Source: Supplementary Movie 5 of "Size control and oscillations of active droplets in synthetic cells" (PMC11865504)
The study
The authors make water-in-oil compartments as synthetic cells; no living cells are involved. They contain a peptide and a polyanion (PSS). The fuel DIC enters from the surrounding oil and turns the peptide into a short-lived activated form that can make coacervate droplets with PSS; the activated peptide then hydrolyses back. The authors study how these droplets behave while fuel is supplied.

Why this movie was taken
It shows one synthetic cell (radius 25.6 µm) at a low fuel level, 70 mM DIC in the oil, about 0.9 mM inside; another movie uses more fuel. Inside are 10 mM peptide, 5 mM PSS and MES buffer. The dye sulforhodamine B marks droplets; colour appears to follow its intensity. Projections of confocal Z-stacks: XZ side view (left), XY view (right). The white outline appears to mark the cell's edge; side views look stretched because of an imaging artifact. Clock 00:00 to 22:41 min, about 9 s per frame. Imaging began after a 30 min wait. Scale bar 10 µm.

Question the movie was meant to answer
At this fuel level, do the number, size and position of droplets change over time, and how?

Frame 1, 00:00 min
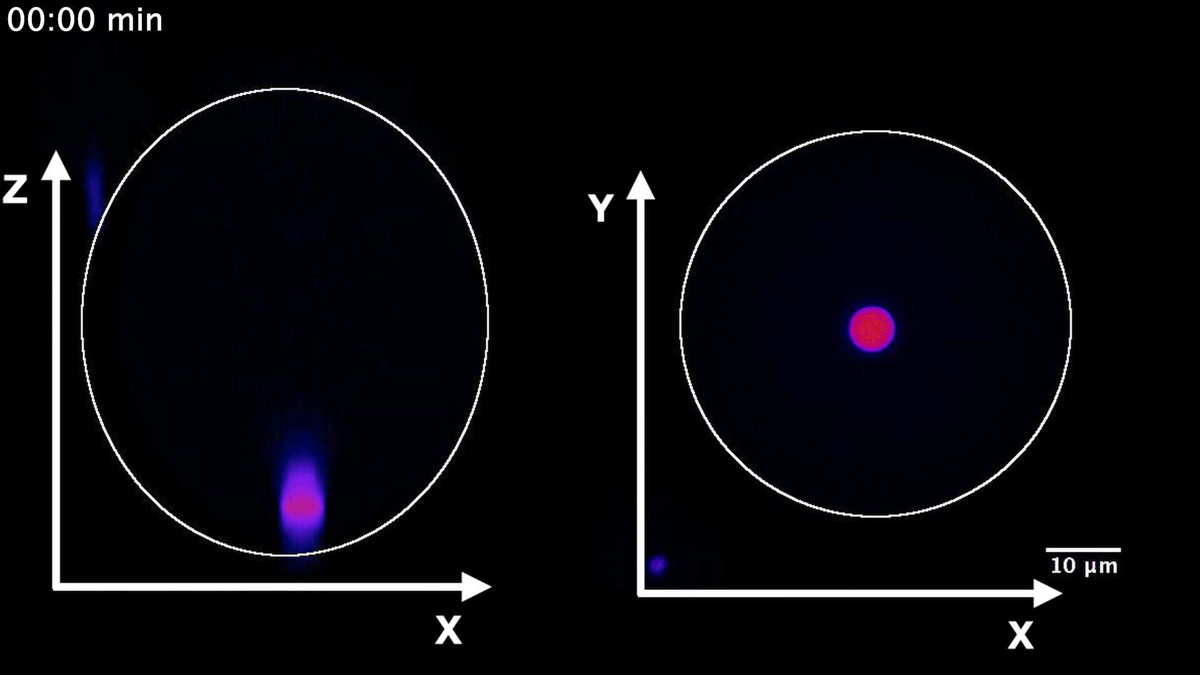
This synthetic cell is a water-in-oil compartment that runs one reaction cycle. DIC crosses from the oil and activates the peptide, probably by removing negative charge so that it can bind the polyanion PSS. Activated peptide and PSS then condense into a coacervate, while hydrolysis steadily returns peptide to its inactive form. A droplet therefore persists only while activation replaces what hydrolysis removes, and with little fuel the amount of condensed material should be small. The experiment asks whether, under this weak but continuing supply, droplets keep their number, size and place.

After the 30 min wait, the cell already holds a single coacervate, round in XY and about 6 µm across, which is well under 1% of the cell's volume if it is spherical. Sulforhodamine B is concentrated there and nearly absent from the surrounding solution, so the two phases are well separated. The droplet lies near the cell's floor and close to its central axis, as expected if a dense coacervate sinks and settles at the lowest point of the curved wall; its tall shape in XZ is optical stretching. Earlier droplets may have fused into this one, but that happened before filming, if at all. The faint spot outside the outline probably belongs to a neighbouring compartment.

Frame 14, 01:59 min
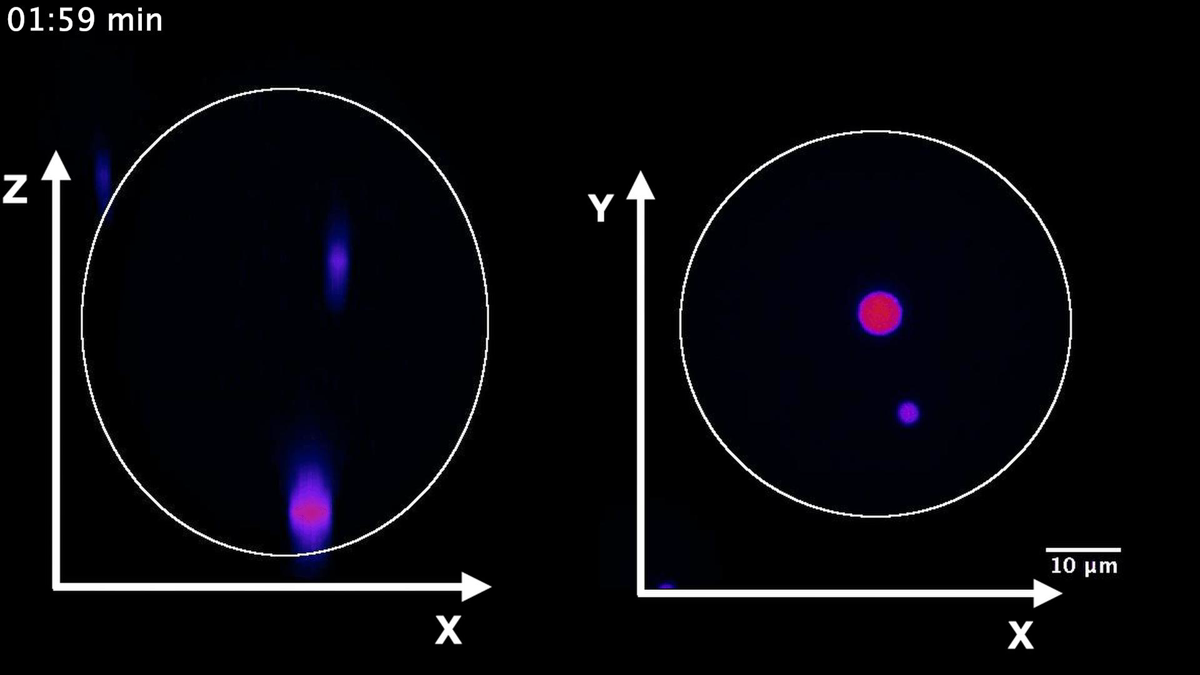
The cell is still making new condensate rather than just maintaining the droplet it has. A second coacervate forms near the roof, almost as far from the settled one as the cell allows. It is absent at 01:22, a faint speck at 01:32, and nearly 3 µm across in XY by 01:59. Activated peptide must therefore exceed the local threshold for condensing with PSS. One likely reason for this site is that the old droplet absorbs activated peptide around it, so supersaturation is highest far away, where fuel also enters through the wall.

The newborn droplet falls roughly a fifth of the cell's height between 01:41 and 01:59, about 0.6 µm/s if the outline spans the true diameter. That speed is plausible for a dense droplet sinking as it grows, probably by taking up peptide and PSS from solution. The old droplet narrows slowly while still alone, from about 6.2 to 5.9 µm by 01:41, so hydrolysis probably outpaces its supply a little before the newborn appears. It only wanders along the floor, and there is no fusion so far.

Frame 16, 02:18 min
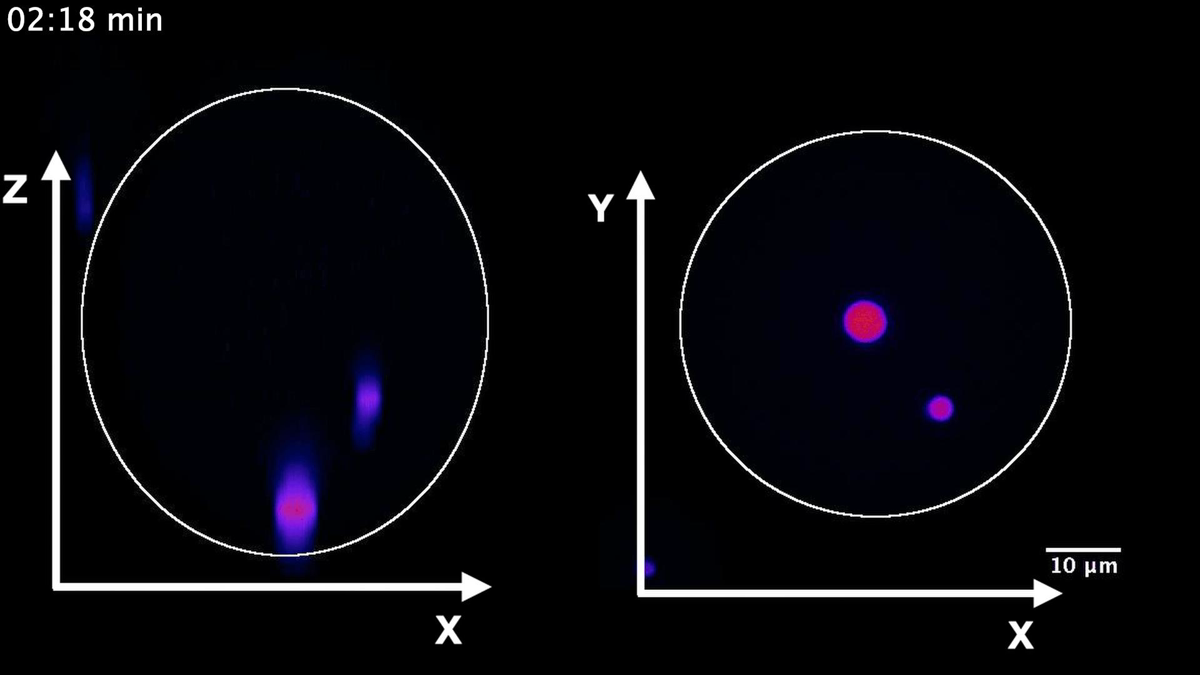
The new coacervate keeps growing as it sinks, and it sinks faster as it grows. It falls about 6 µm by 02:08 and another 9 µm by 02:18, or roughly 0.65 and then 1.0 µm/s, taking it from above the midplane to about a third of the cell's height. In XY it widens from just under 3 to about 3.4 µm. Sedimentation speed should scale with radius squared, so this modest growth could account for much of the acceleration. Its stronger sulforhodamine B signal fits continued uptake of material, though a small droplet also looks dimmer because of optical blur.

The droplet also drifts about 4 µm sideways, while the old one shifts about 2 µm in the opposite direction. Brownian motion or weak internal flow could cause this; a fixed attraction toward the old droplet is not evident. The old droplet narrows from about 5.9 to 5.7 µm, a loss of roughly a tenth of its volume in 18 s. The newborn therefore probably takes activated peptide that would otherwise have replaced what hydrolysis removes from the old one. They have not fused.

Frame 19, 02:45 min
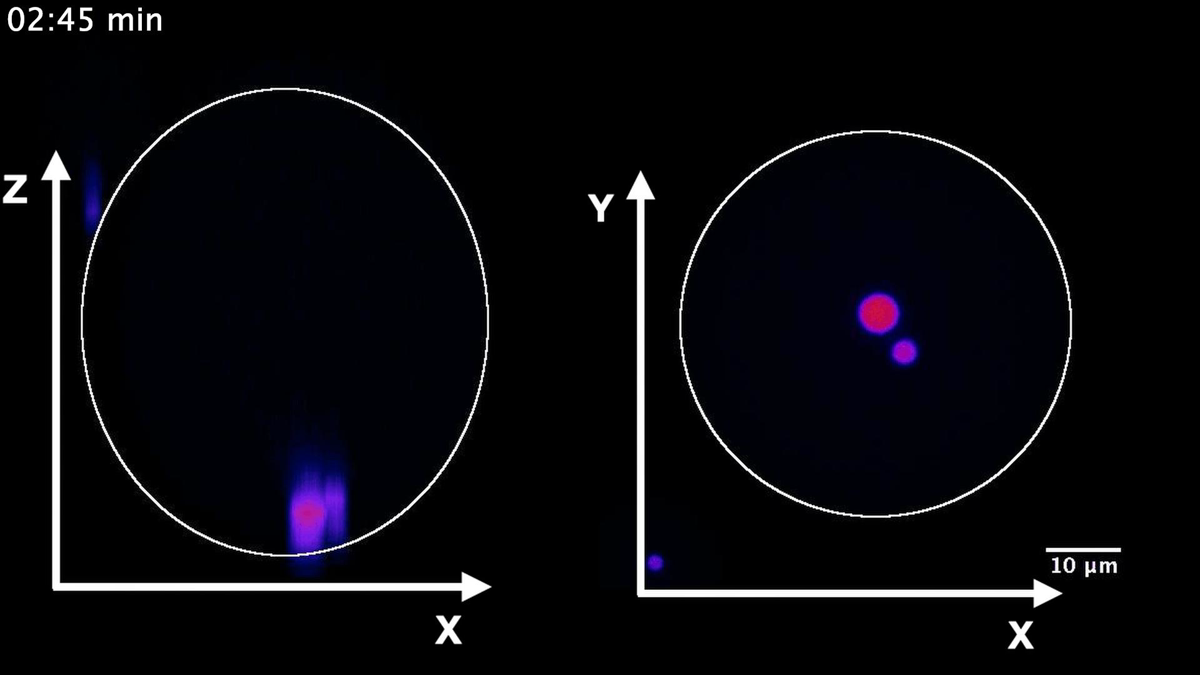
The newborn coacervate completes its descent and settles on the curved floor beside the old one. Its fall slows from about 0.75 µm/s to 0.4 µm/s, then nearly stops after 02:36, probably because the solution must be squeezed out from beneath it as it nears the wall. It also moves inward, so the gap between droplet centres in XY shrinks from about 15 to 10, 9 and 6 µm.

The curved floor should funnel dense droplets together, but the largest inward step, over 5 µm in 9 s, occurs while the newborn is still well above the wall. That exceeds typical Brownian motion for its size, so internal flow or a chemical gradient may contribute.

The newborn's growth levels off near 3.4 µm, while the old droplet keeps narrowing, from about 5.7 to 5.4 µm. Two droplets now share one weak supply of activated peptide, so the old one probably takes up less than it loses by hydrolysis. The droplets remain separate in XY, and their overlap in XZ reflects projection and blur. Proximity makes fusion possible, but it has not happened.

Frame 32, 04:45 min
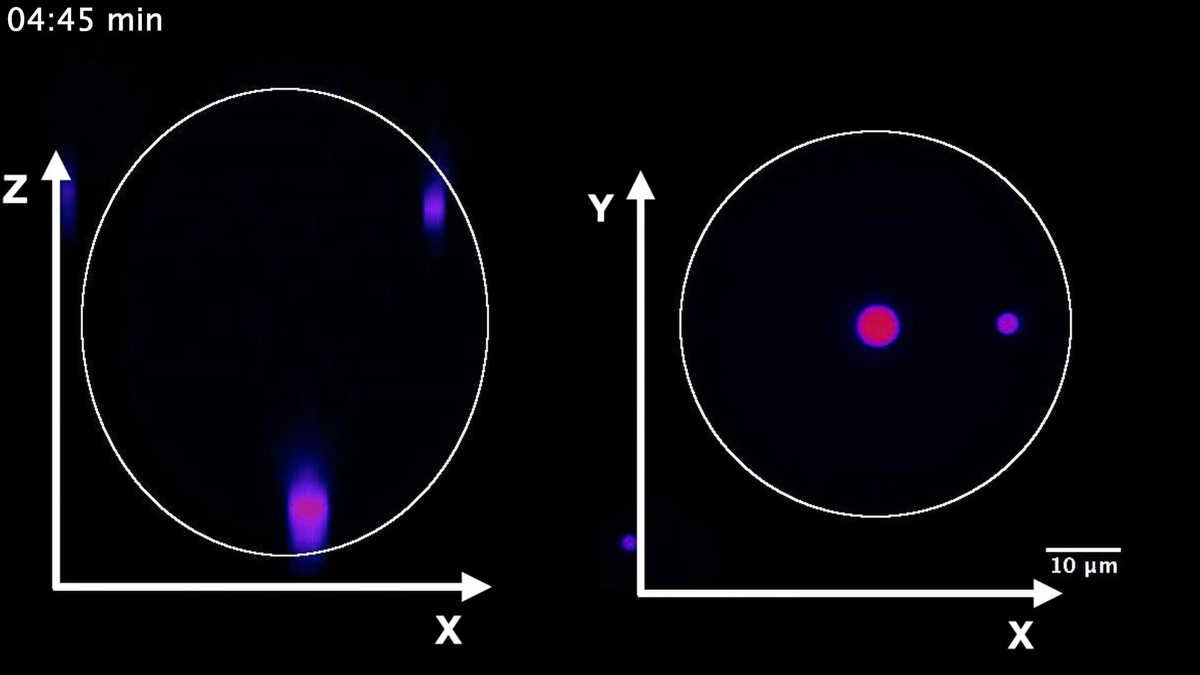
The synthetic cell completes one round of droplet formation, sinking and fusion, then starts another. For over half a minute the two coacervates jostle side by side on the floor, their centres closing to about 5 µm by 03:22, near contact. By 03:31 only one round droplet remains. The old droplet had narrowed to about 5.3 µm, and the product measures about 5.8 µm, close to the 5.7 µm expected if their volumes add, so the newborn fused with the old droplet rather than dissolving. Rapid rounding suggests liquid condensates driven by surface tension. Fusion thus returns nearly all that the old droplet lost while the newborn grew.

Fusion does not end supersaturation: at 04:17 another coacervate appears near the roof, 2¾ min after the first birth. Continued DIC entry probably rebuilds activated peptide far from the old droplet, which takes it up. This newborn grows to nearly 3 µm, descending about 6 µm between 04:26 and 04:45 and moving outward by a similar distance, so it stays near the wall. That favours internal flow over a steady pull toward the old droplet, though flow itself is not visible.

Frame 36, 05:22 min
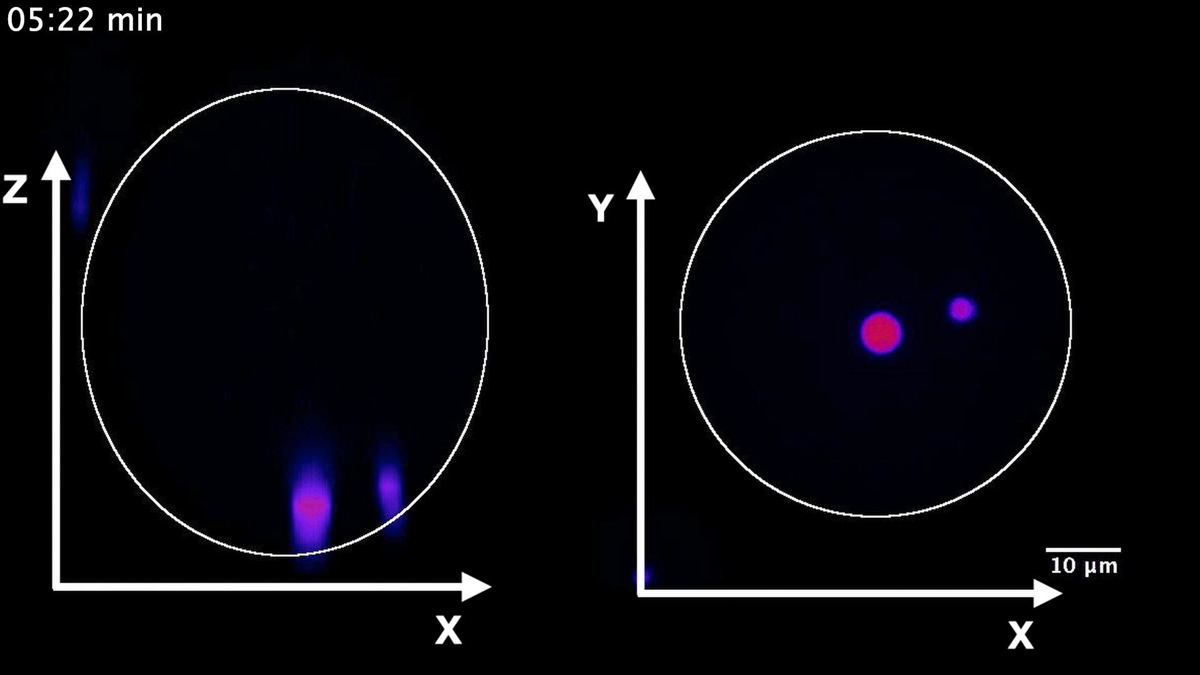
The second newborn coacervate repeats the first one's trip to the floor, so this weakly fuelled cell delivers new condensate to the same place again. It keeps growing on the way, from just under 3 to about 3.4 µm in XY, probably by taking up activated peptide and PSS, and falls at about 0.7 and then 1.0 µm/s. The last step slows to roughly 0.6 µm/s as it nears the wall, where drag rises.

Its path bends: in the upper half it drifts slightly farther outward, then from about the midplane it turns inward, and the gap between droplet centres shrinks from nearly 19 to 11 µm. The turn starts while it is still several µm from the wall, so sliding down the curved floor cannot explain all of it. A circulating flow could bend the path this way; attraction along a chemical gradient near the old droplet could explain only the inward part. The old droplet hardly moves but narrows again, from about 5.7 to 5.6 µm, losing nearly a tenth of its volume while the newborn grows. The two remain well separated, with no fusion yet.

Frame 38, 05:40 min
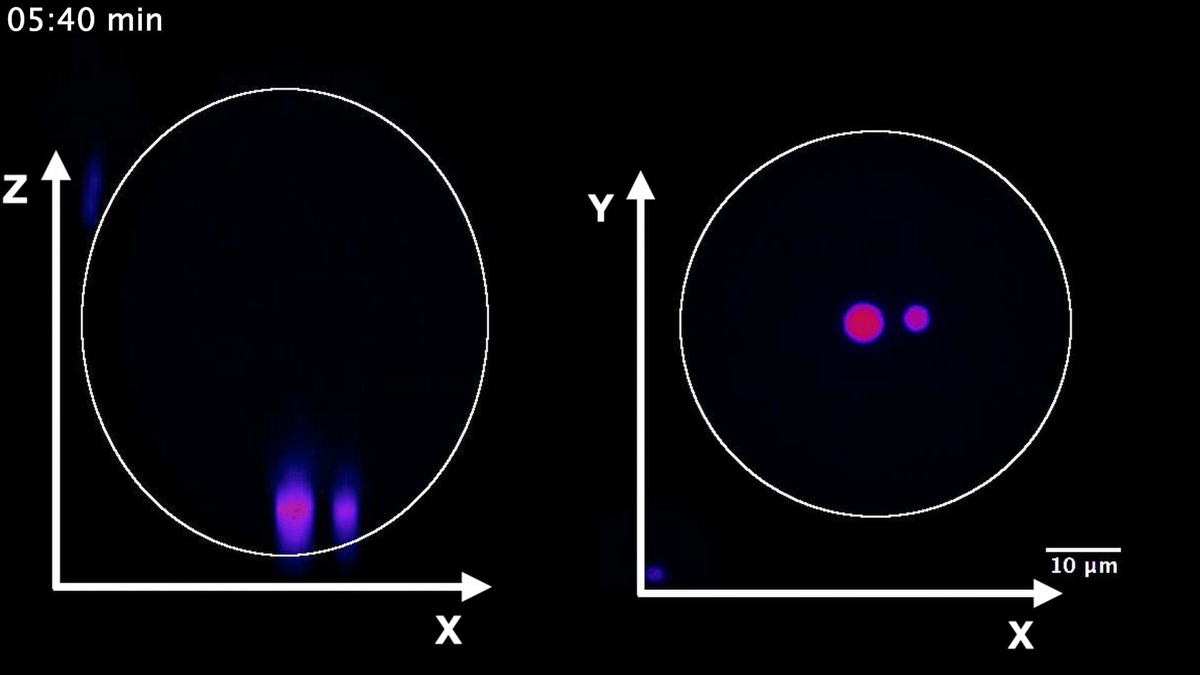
The second newborn coacervate completes its descent and slides along the curved floor toward the old droplet, setting up another possible fusion. Its fall slows to about 0.3 µm/s by 05:31, then nearly stops at the old droplet's level, while it keeps moving inward at about 0.35 µm/s. Gravity along the sloping floor could supply much of this motion, although it does not slow as the slope flattens.

The old droplet does not move to meet it. It shifts about 2.6 µm, crosses the cell's axis, and retreats from the newborn, which gains on it, closing the gap between centres from about 11 to 9 and then 7 µm. This argues against strong mutual attraction. A shared flow, perhaps including solution pushed ahead of the newborn, would fit, but Brownian motion could explain the old droplet's shift.

The newborn stays near 3.4 µm across, so its growth has levelled off as it did after the first descent. The old droplet continues to narrow, from about 5.6 to 5.4 µm, as in the first round. About 2–3 µm of solution still separates their surfaces, so they have not fused.

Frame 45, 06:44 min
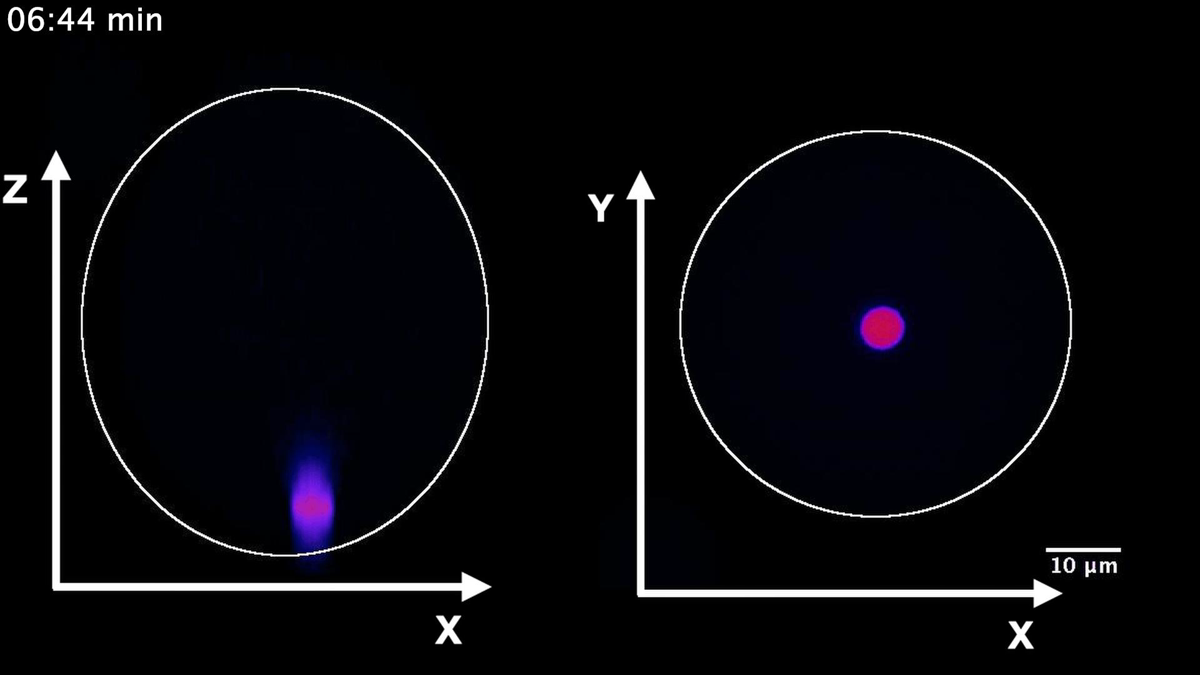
The second newborn coacervate fuses with the old droplet, so the cell again holds one condensate and has completed a second round of birth, sinking and fusion. Their centres close from about 7 to below 5 µm by 05:58, the old droplet making most of the first approach, and they stay near contact until 06:08. They then part slightly, to over 5 µm at 06:17, and by 06:26 one round droplet remains. Close approach alone is therefore not enough; the thin film of solution between them must also drain. The product is about 5.9 µm across, close to the sum of 5.3 and 3.5 µm droplets.

The old droplet lost about a quarter of its volume while this newborn grew and waited, and fusion restored it, as in the first round. Hydrolysis probably removes activated peptide from both droplets while the newborn takes up part of the fresh supply, so material shifts between them with little change in total. Births and fusions each recur after about 2¾ min, hinting at a regular cycle. No third newborn has appeared by 06:44.

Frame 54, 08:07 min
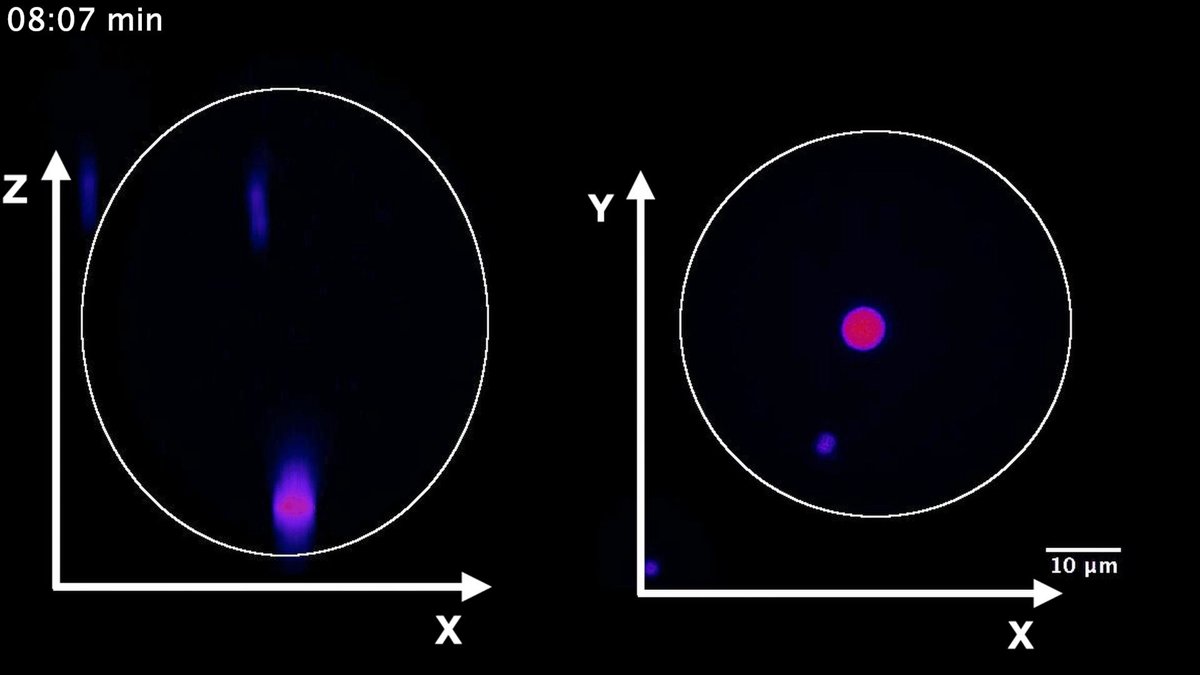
The cell begins a third round of nucleation after more than a minute with only its settled coacervate. A newborn is faintly visible in the upper part by 07:49, probably because DIC entry rebuilt activated peptide there past the condensation threshold. It grows to about 2.5 µm across by 08:07 and sinks about 3 µm in the last 9 s, slowly, as expected for such a small droplet. It also moves about 5 µm outward, away from the old droplet, which again suggests internal flow rather than attraction.

This wait, about 3½ min after the second birth, is longer than the last, so births recur but not on a strict clock; chance nucleation could explain the difference. The old droplet wanders across the axis at about 5.9 µm with almost no shrinkage while it is alone. Its earlier losses came while a newborn was growing, so a lone droplet seems to be held near balance between uptake and hydrolysis, and competition from a second droplet probably tips it into shrinking.

The droplet outside the outline, seen since the start, slips briefly out of view at 06:44 and returns at the same height, probably condensate in a neighbouring compartment.

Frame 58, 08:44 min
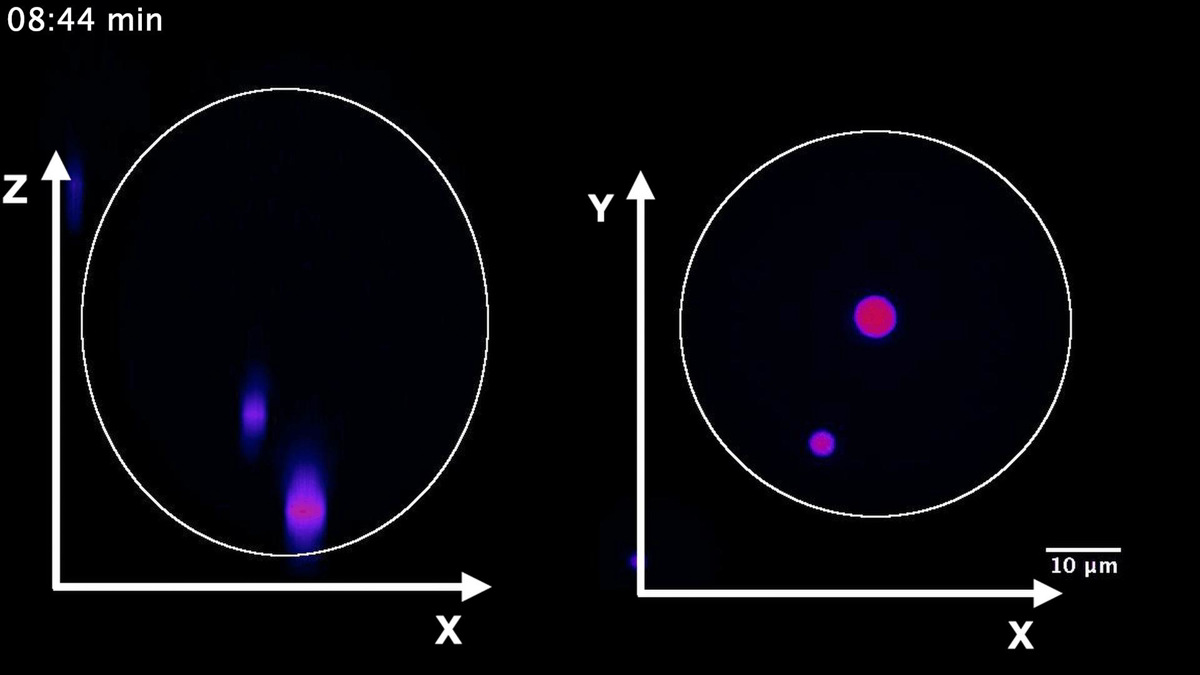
The third newborn coacervate grows as it sinks, so the cell again carries freshly condensed peptide and PSS from its upper part toward the floor. It widens from about 2.5 to 3.3 µm and falls some 22 µm in 37 s, speeding up from about 0.45 to 0.7 µm/s. That gain is roughly what radius-squared sedimentation predicts. Yet the two earlier newborns reached about 1.0 µm/s at nearly the same size, so something beyond size, perhaps local flow, probably also affects speed.

Its path bends like the second one's: it drifts outward until 08:35, when its center is nearly 20 µm from the cell's axis, then turns inward below the midplane while still about 4 µm from the wall. This repeat strengthens the case for a circulating flow, though flow itself remains unseen. The old droplet moves about 2 µm toward the axis, away from the newborn. After holding its size while alone, it starts to narrow as the newborn grows, from about 5.8 to 5.7 µm, nearly a tenth of its volume. Their centers are still about 18 µm apart in XY, so fusion is not imminent, and the loss cannot come from contact.

